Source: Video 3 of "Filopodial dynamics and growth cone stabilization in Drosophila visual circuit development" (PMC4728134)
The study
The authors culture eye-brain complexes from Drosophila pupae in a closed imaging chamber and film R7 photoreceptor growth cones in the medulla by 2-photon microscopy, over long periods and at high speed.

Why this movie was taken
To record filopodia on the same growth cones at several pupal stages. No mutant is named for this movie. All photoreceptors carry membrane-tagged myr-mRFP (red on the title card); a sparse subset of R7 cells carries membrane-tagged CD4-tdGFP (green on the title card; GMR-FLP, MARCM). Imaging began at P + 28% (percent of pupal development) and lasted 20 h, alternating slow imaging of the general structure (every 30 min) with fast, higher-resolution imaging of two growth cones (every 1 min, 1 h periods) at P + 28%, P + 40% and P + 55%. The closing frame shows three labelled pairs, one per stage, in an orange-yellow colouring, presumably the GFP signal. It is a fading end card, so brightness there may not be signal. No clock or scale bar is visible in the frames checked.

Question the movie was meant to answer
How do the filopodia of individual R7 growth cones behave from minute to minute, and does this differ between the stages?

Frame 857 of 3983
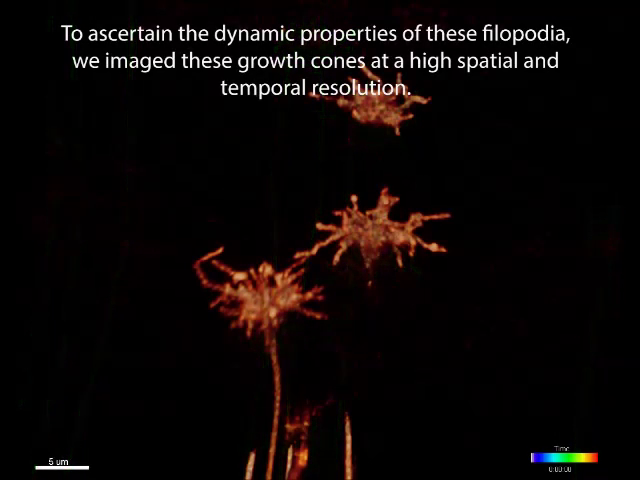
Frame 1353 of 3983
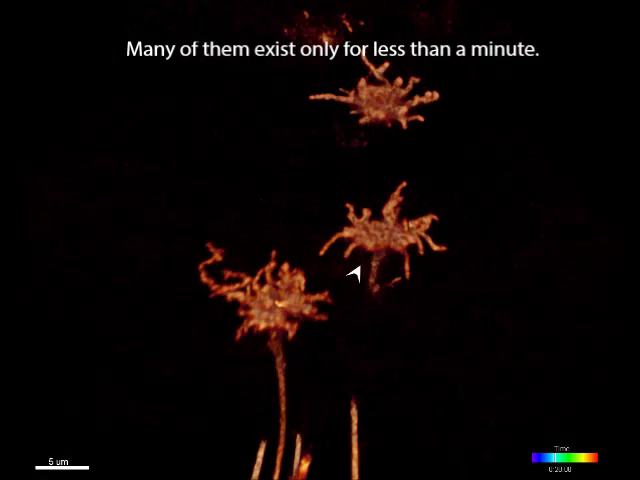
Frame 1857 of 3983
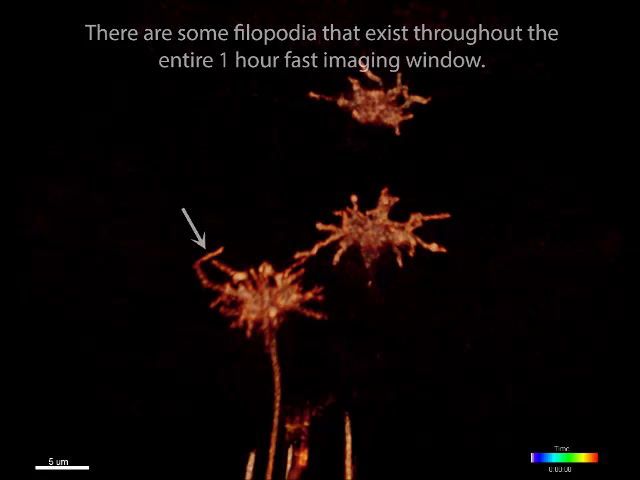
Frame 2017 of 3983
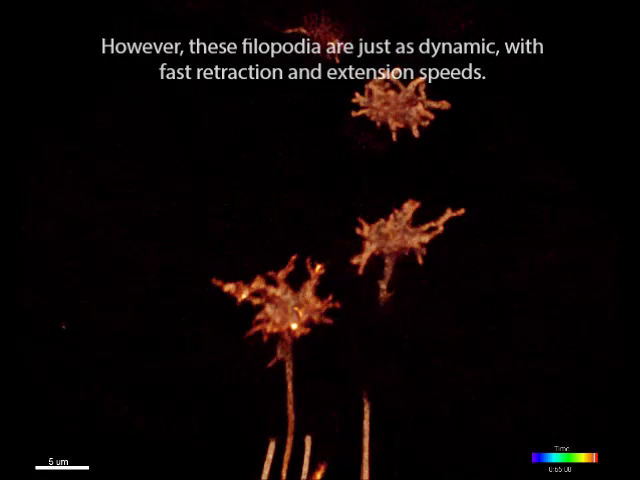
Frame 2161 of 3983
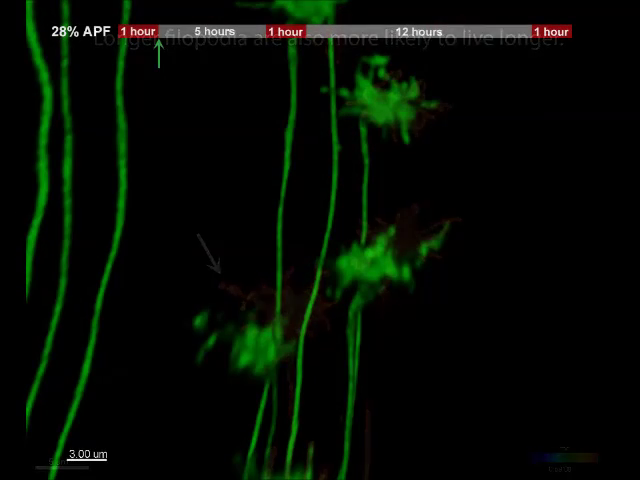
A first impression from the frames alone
One flank of an R7 cone repeatedly carries the longest process over about 20 hours, although its filopodia turn over. The middle cone has a prominent outer-flank process in the P+28% hour (857, 1353, 2017), in the slow views (2161, 2263, 2942), in the P+40% hour (2377-2829) and as the straight, steady filopodium at P+55% (3395-3734). It looks less prominent around 3055, so this is probably not one continuous filopodium. The recurrence on one flank is seen. A lasting biased site, set by local adhesion, an attractive neighbour or a cortical mark, is inference. If real, the steady late filopodium would be the last form of an early spatial bias rather than a random survivor. Fixed tissue geometry or projection could also favour that side.

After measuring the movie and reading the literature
One-sided longest filopodium in one of three cones
One of three visible fly R7 nerve endings most often shows its longest finger on the same side in three one-hour recordings spread over 20 hours, but the other two endings change sides, so a lasting preferred side is not shown and chance, picking one ending and the tilted view remain the likelier explanation.

In this movie, 1 of 3 visible R7 growth cones keeps its longest process mainly on one side in all three recorded hours; 2 of 3 do not. The test that matters, registered 3D angles over many cones, cannot be run from these projections, so any cause is untested.

R7 growth cones are radial brushes at P+28% and are thinned by P+55%. For the middle cone, the outer sector held the longest process in 62%, 87% and 100% of samples at P+28, 40 and 55%, stable to threshold. The evidence is thinner than the frame list suggests: the on-screen clock shows the P+28% hour is played twice. In that hour's first third the outer side led in only 19% of samples, because filopodia facing the neighbour were longer and later withdrew. In the 12 h slow view the outer process shrank nearly to the body around frame 3032, then an up-right spike settled.

The left cone went from left to mixed to up-right and the top cone from left to right to up. Agreement in at least one of three cones is expected by chance with probability about 0.3 to 0.58, depending on how many sides are distinguishable (inference). The middle cone's profiles correlate between consecutive stages (r about 0.5; 3% and 6% of rotations do as well), which goes against pure chance, but not from P+28% to P+55% (r=0.09). I first suspected foreshortening; it is not demonstrated, since sideways/upward reach differs between cones in the same view (1.54, 1.22, 1.04). Shared tissue geometry may contribute: at P+40% the right side leads in all three cones, and at P+55% both followed cones point up-right. Video 4 is equivocal.

The paper plots filopodial angles of two cones at these stages (Figure 4-figure supplement 1a). By eye no dominant angle persists to P+55%, though weaker lines near zero might recur and the common angular zero is not stated. Figure 4-figure supplement 2 does not treat angle. The text separates early motile from late quiet stable filopodia, with a gap near P+50%; this opposes continuity, not a remembered site. EGFR asymmetry in other fly axons is a conceivable mechanism with no evidence here.

Verdict: a partial recurrence in one selected cone is seen; a lasting bias is not shown. Chance and selection, perhaps with view, about 60%; shared geometry 22%; biased site 10%; one continuous filopodium 8%.

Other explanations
Shared tissue or view geometry (about 22%). For: at P+40% the right side leads in all three cones (53, 87, 71%) and at P+55% both followed cones point up-right (47 and 35 deg), so the left cone points toward its neighbour, not away; middle and top cone bodies come to lie right of their axons. Against: left and top cones were mainly left-sided at P+28%, and the top cone points up at P+55%. Untested: tissue axes cannot be registered.
Cell-specific biased site set by adhesion, a neighbour or a cortical mark (about 10%). For: consecutive-stage correlations in 1 of 3 cones. Against: none between first and last stage, 2 of 3 cones do not show it. Mechanism untested: no marker of site, adhesion or partner in the movie.
One continuous filopodium (about 8%). For: an outer process in most views. Against: branching, merging and replacement within the P+28% hour, near gap at 3032, different angle and activity at P+55%. 30-min slow sampling cannot fully exclude it.

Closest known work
PMC4728134 (opened; source, nearest): same cones, per-filopodium angle, length and lifetime; it does not test angular persistence between stages. What is left as new is only that untested question and a partial recurrence in 1 of 3 cones.
PMC3990184 (opened, passages): intrinsic EGFR asymmetry distinguishes dynamic and static filopodia in Drosophila DCN axons and cultured neurons; a conceivable mechanism, not R7 flank memory.
PMC7067798 (opened, passages): 1-2 bulbous synaptogenic filopodia per R7 terminal, limited by autophagy; same cell, late stage, no angular recurrence in the passages read.
PMC12931088 (opened, passages): R7 filopodia tracing, growth angle defined; warns that 2D analysis misrepresents directions.
PMC5651867 (abstract only): repeated filopodial elongation in cultured cells; analogy.

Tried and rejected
Foreshortening as the full explanation: dropped as a main claim, because the sideways/upward ratio differs between cones in one view (1.54, 1.22, 1.04) and is 1.03 in the middle cone at P+55%.
A persistent angular profile from first to last stage: not found (r=0.09, -0.21, -0.19 for middle, left, top).
Threshold 45-80: no material change.
Repeat in Video 4: equivocal; Videos 2 and 5 unusable.
Authors' heat maps: no single dominant angle from P+28% to P+55% by eye, but a weak recurring line near zero possible.
Not run: 3D registration, and tissue labelling of the favoured side.
Early P+28% separation of touching left and middle cones is approximate; a different cut gave a similar fraction (64 vs 62%).

